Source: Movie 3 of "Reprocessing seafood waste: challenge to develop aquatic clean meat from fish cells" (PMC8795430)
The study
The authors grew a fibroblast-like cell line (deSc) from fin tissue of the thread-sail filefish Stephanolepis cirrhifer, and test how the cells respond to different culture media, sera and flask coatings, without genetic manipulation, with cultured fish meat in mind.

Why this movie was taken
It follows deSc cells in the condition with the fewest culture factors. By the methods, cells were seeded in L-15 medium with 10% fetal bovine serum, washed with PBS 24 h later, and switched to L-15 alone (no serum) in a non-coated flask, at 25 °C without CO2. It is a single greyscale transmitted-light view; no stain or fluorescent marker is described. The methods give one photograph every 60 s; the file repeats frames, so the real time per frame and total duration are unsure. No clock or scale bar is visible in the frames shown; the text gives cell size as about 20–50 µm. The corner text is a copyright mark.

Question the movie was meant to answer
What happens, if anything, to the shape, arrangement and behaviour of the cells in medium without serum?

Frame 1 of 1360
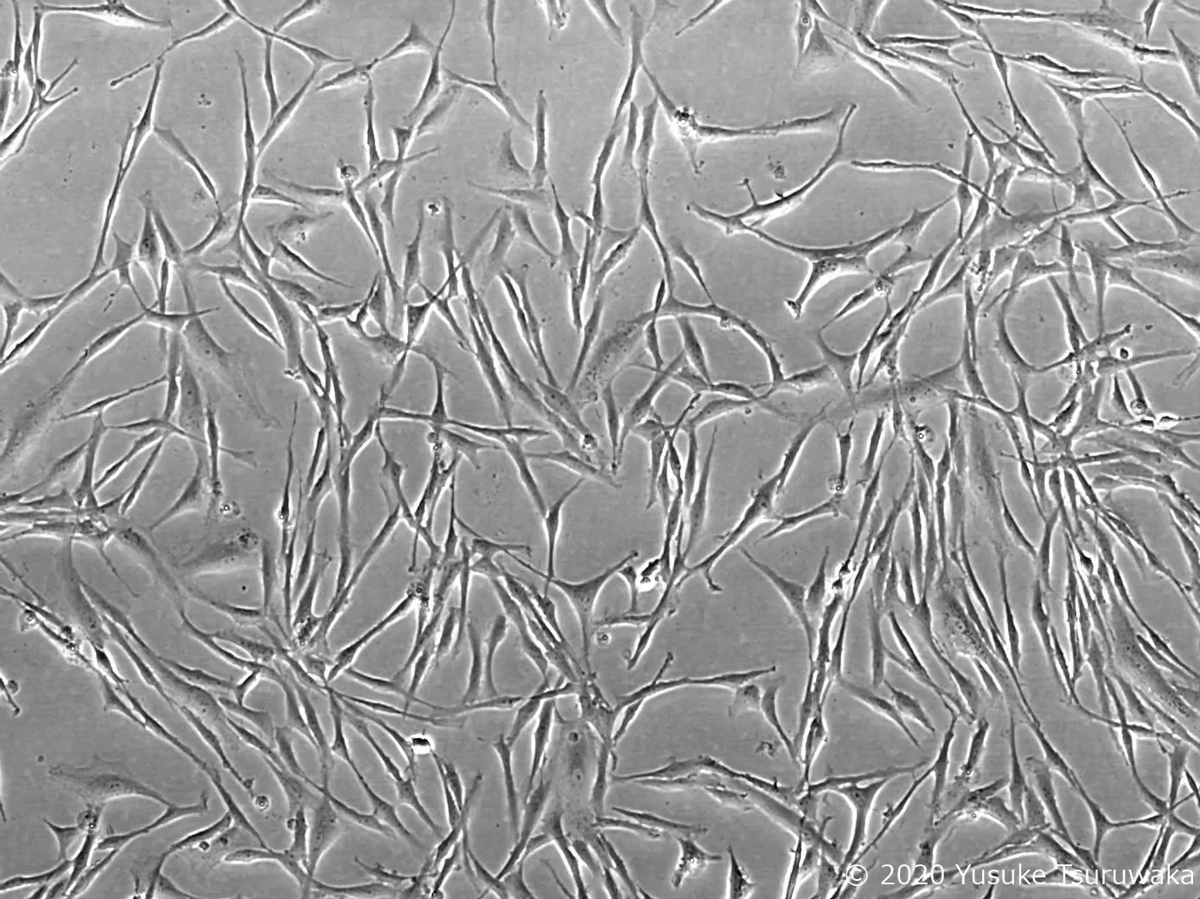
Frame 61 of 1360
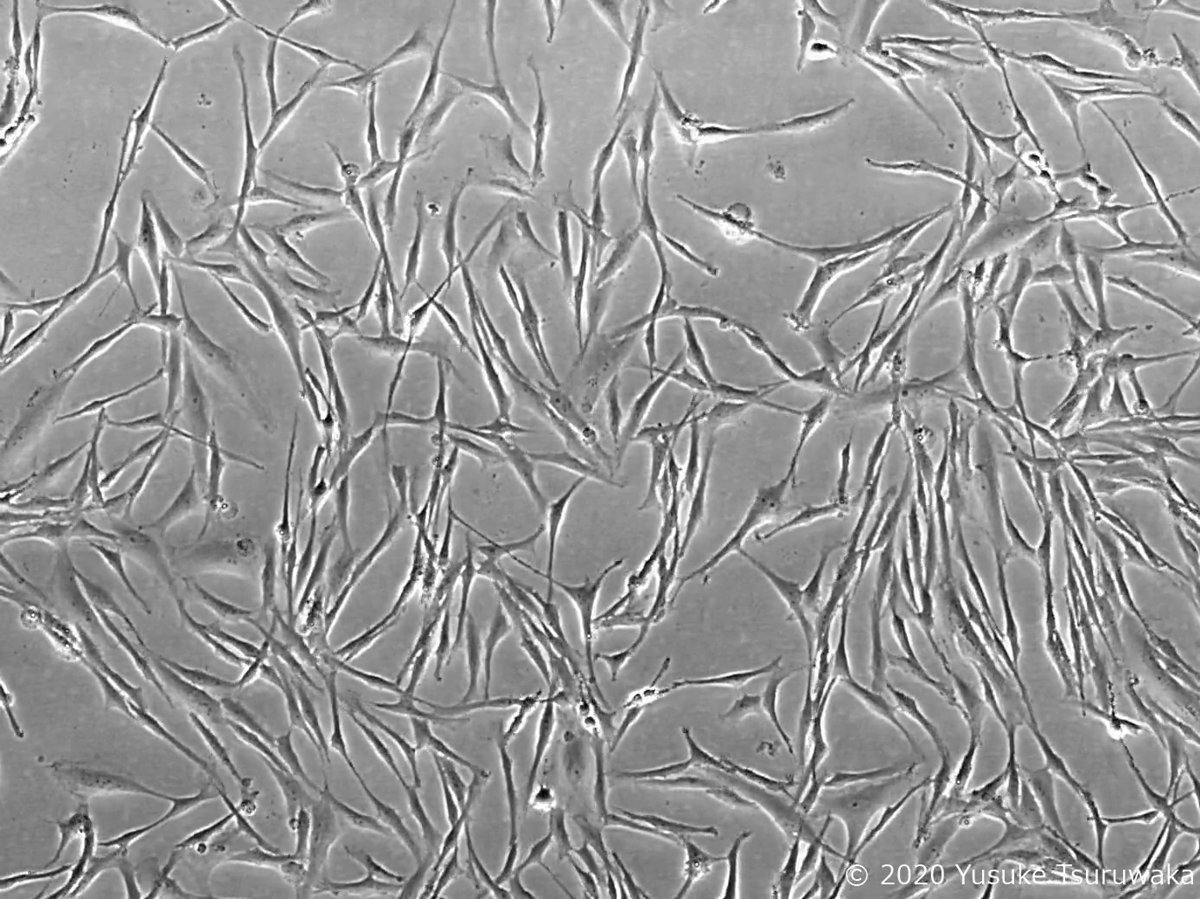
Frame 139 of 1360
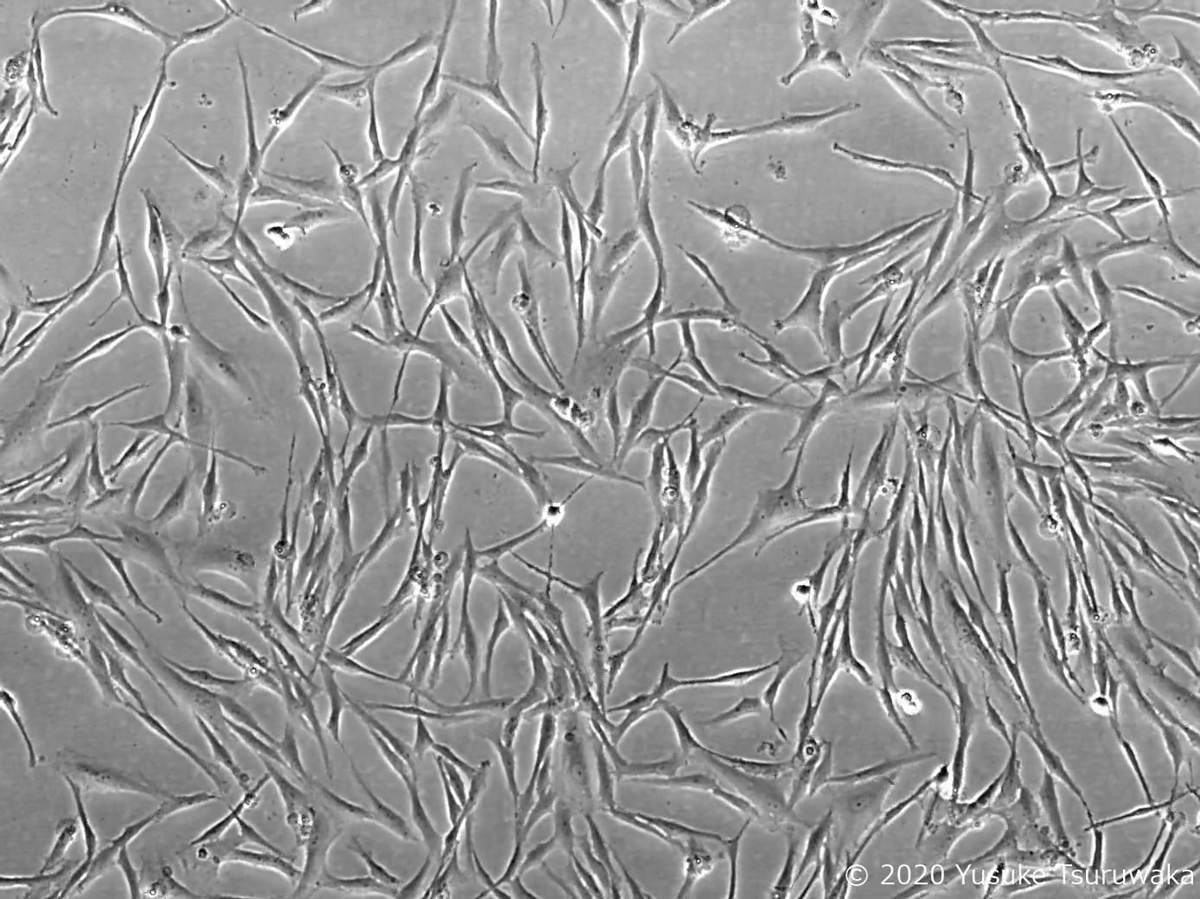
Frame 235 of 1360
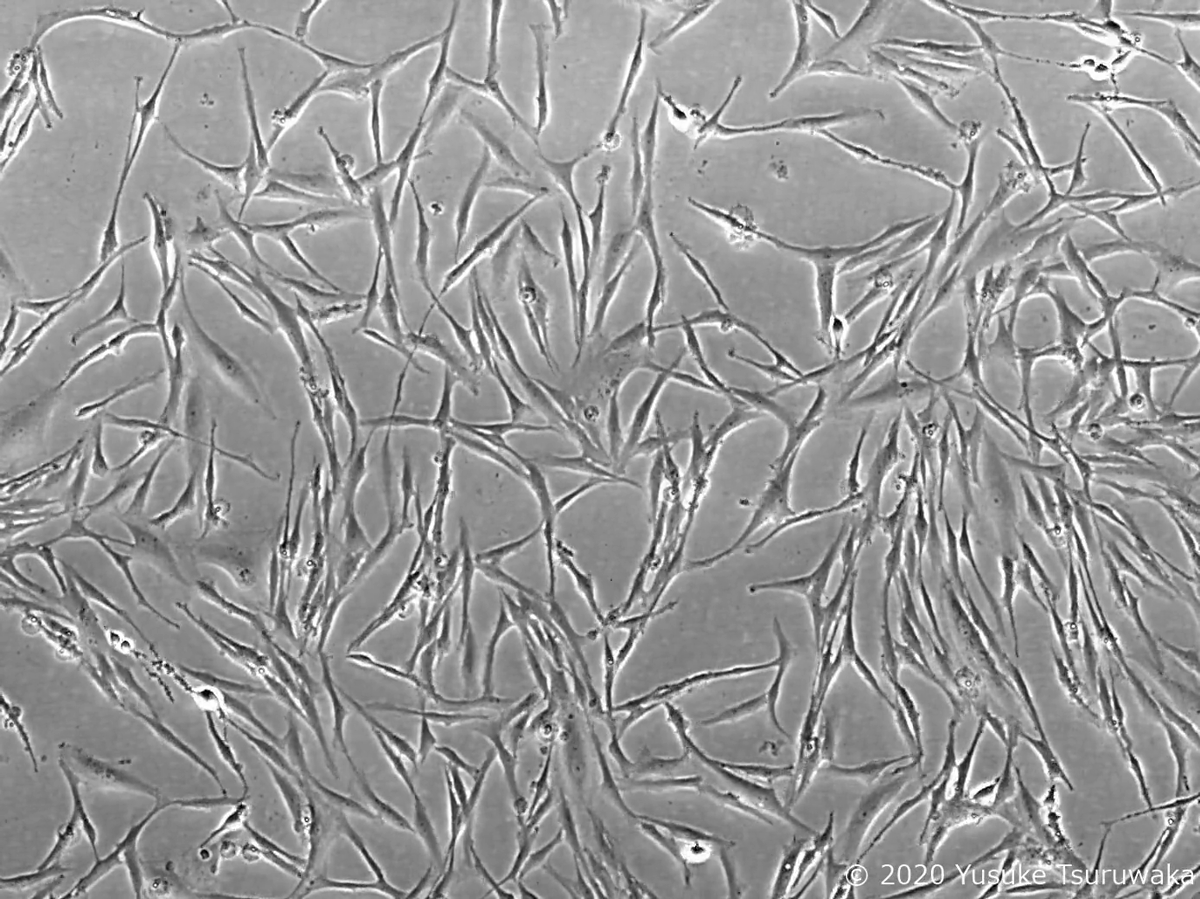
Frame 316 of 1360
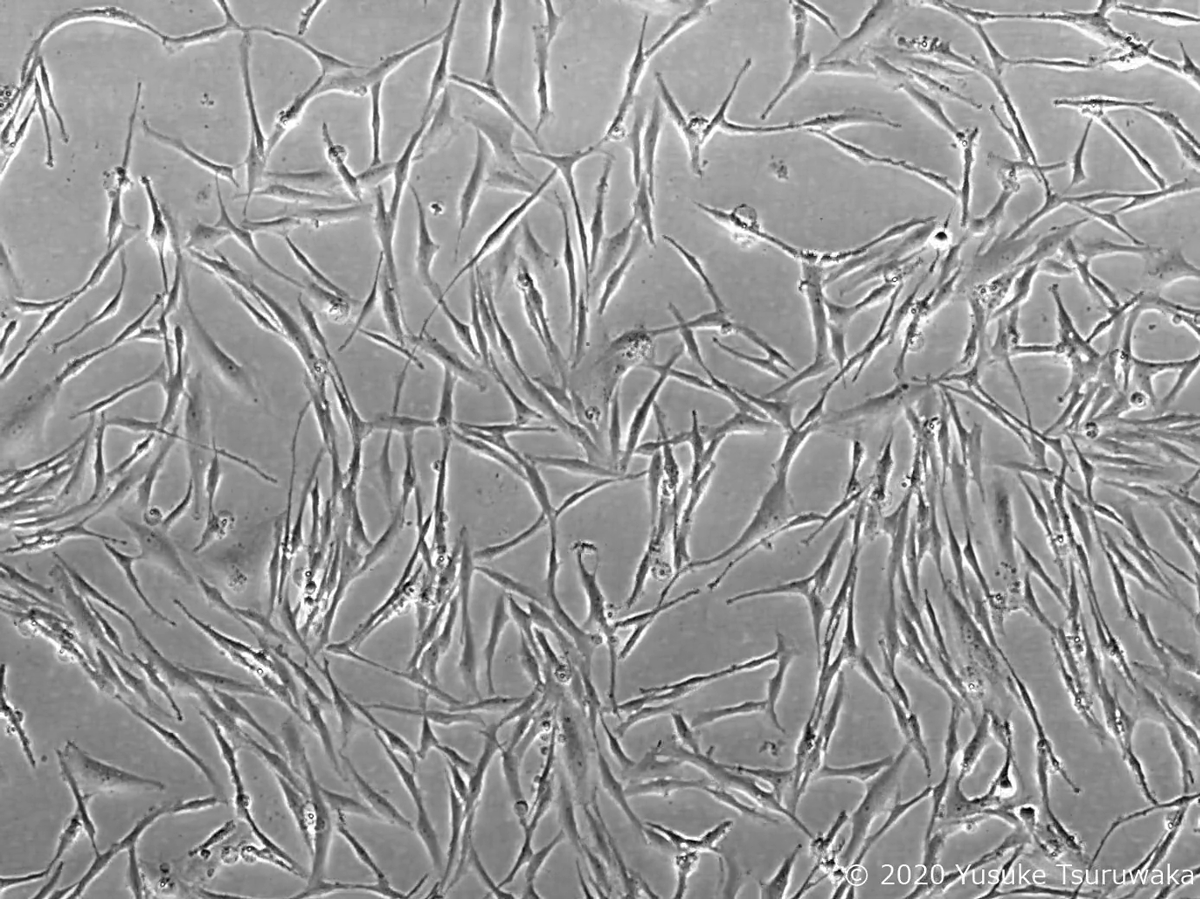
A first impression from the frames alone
Apparent mitoses look too fast for the stated 60 s interval, so the movie probably covers much more than about 7.6 hours. Seen: cells round, pair and lose their brightness within tens of file frames. The right-hand stream cell is bright at 811-816 and re-spread by 855; the last clear pair spans about 982-1000. Background: about 454 of 1360 frames are distinct, so three file frames are roughly one photograph. At 60 s, rounding to re-spreading would take only about 6-20 min. Known: animal cell mitosis more often takes about half an hour to over an hour, and 25 °C should not speed it up. The early rate also looks high: 22-34 candidate roundings per 100 file frames would be that many in about 33 min, which in a field of a few hundred cells (my rough guess) implies doubling within hours. Inference: the true interval is probably several minutes and the movie lasts a day or more. If so, completion of cycles begun in serum is a weaker explanation for the long early run of divisions.

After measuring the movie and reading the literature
Cell divisions fit the stated camera interval
The fish cells seemed to divide too fast only because every third frame had been kept for analysis and this was mistaken for repeated frames; if each frame is one photograph a minute, as the paper says, the 24 divisions timed took about half an hour each and the movie lasts about 23 hours.

Fish fin cells kept without serum go on dividing for much of this movie. The first reader thought these divisions too quick for one photograph a minute and concluded that the camera interval must be longer than stated. The divisions are real, but the argument rests on a counting mistake.

What could not be tested: raw timestamps and the dropped frames are unavailable.

Of 48 rounding tracks viewed, 24 were divisions clear enough to time. A spindle-shaped cell draws up into a bright ball, splits into two lobes and the daughters flatten. Medians are 15 file frames from rounding to splitting and about 31 to re-spreading; an automatic halo width gives 30. The reader's file-frame timing was about right.

The conversion to minutes was not. The claim that only 454 of 1360 frames are distinct matches the number left after the decoder kept every third frame, and the same arithmetic explains 5 of 5 movies. The viewer shows the nearest kept frame for any frame requested. A repetition test with synthetic controls found no twofold, fourfold or fivefold repetition in Movie 3. Threefold cannot be tested there, but is absent in 3 of 3 movies where it can be, Movies 1, 5 and 7. One frame per minute then gives 15 min to splitting, 30 min to re-spreading and 22.7 h of film. Mammalian lines average about 45 min at 37 C, so this is brisk for 25 C but not impossible; I found no clocked value for a fish fin line.

The 60 s itself is inferred. The paper says the serum-free change occurs within 24 h and, for Movie 5, that granules appear at 5 h and rounding 3 h later; by eye these come at about frames 240-390 and from about 480. Movie 5 cells split in 16 file frames, as in Movie 3.

Against this reading, halo width and re-spreading time agree better across Movies 3, 1 and 5 in kept frames (10, 9, 10; 10.5, 11, 13) than in file frames (30, 18, 20; 31.5, 22, 26). Different media could contribute, which is untested. A granule count showed no sharp onset, rough colony drift in Movie 7 is slower than reported if Fig. 4c's scale applies, and the authors' hours may have been counted from frames.

The reader was right that the film runs well beyond 7.6 h, to about a day, but for the wrong reason. There is no good evidence that the interval differs from 60 s. Whether cycles begun in serum explain the early divisions remains open. Raw timestamps would close the matter.

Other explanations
1. Each Movie 3 photograph shown three times at 60 s (7.6 h). For: the two kept-frame agreements above; Movie 7 colony drift, about 40 px per 60 file frames by rough reading, comes nearer the reported 38 um/h with threefold repetition if Fig. 4c's scale applies, which is unverified, though a check shows no threefold repetition in that movie. Against: its premise was an artefact; Movie 3 alone would have to differ from Movies 1, 5 and 7; splitting 5 min after rounding at 25 C would be very fast. About 0.03.
2. One photograph per file frame but an interval of several minutes (about 2 days or more). For: half an hour at 25 C is brisk beside about 45 min in mammalian lines at 37 C; a related fish line doubles in about 40 h. Against: Movie 5's 5 h/8 h events, 'within 24 h', the stated 60 s. About 0.07.
3. The bright cells are not dividing. Two daughters re-spread in the 24 timed strips, so rejected for those; some of the other 24 viewed are debris or death. 
4. Other irregularity, such as dropped photographs or uneven spacing. Not excluded. About 0.03.

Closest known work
Nearest: PMC5077699 (passages opened): live imaging of seven human and mouse lines, mitosis averages about 45 min and lengthens from 49 to 60 min when MCF10A go from 37 to 34 C. Same: mitosis under an hour. Differs: mammalian cells, fluorescent biosensors, other end points. PMC4047485 (passages opened): scorpionfish fin line, L-15 + 10% FBS at 25 C, doubling about 40 h; no mitosis timing in the passages read. PMC10551030 (passages opened): label-free mitosis annotations in human cells; method only. PMC8795430: source. Searches found no clocked mitosis time for a fish fin line. Left as new: only a descriptive duration for deSc cells, dependent on the stated interval.

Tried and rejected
Raw frame differences as a repeat test: dominated by a rhythm of about 8 kept frames in Movies 3 and 4 and 12 in Movie 1, all equal to 24 file frames, which I infer is video compression; replaced by the smoothed test with controls, whose controls for some larger factors at step 2 were undefined (nan) and were not used. CoCoon speed (Movie 7) and filament growth (Movie 4) as clocks: pixel scale unverified, filaments not traced. Movie 5 spot count as an onset clock: gradual, no sharp onset. Movies 4 and 7 for division timing: too few clean cases. The first Movie 1 detector found only 4 candidates and was replaced. The first multi-movie detection run finished only the main movie.

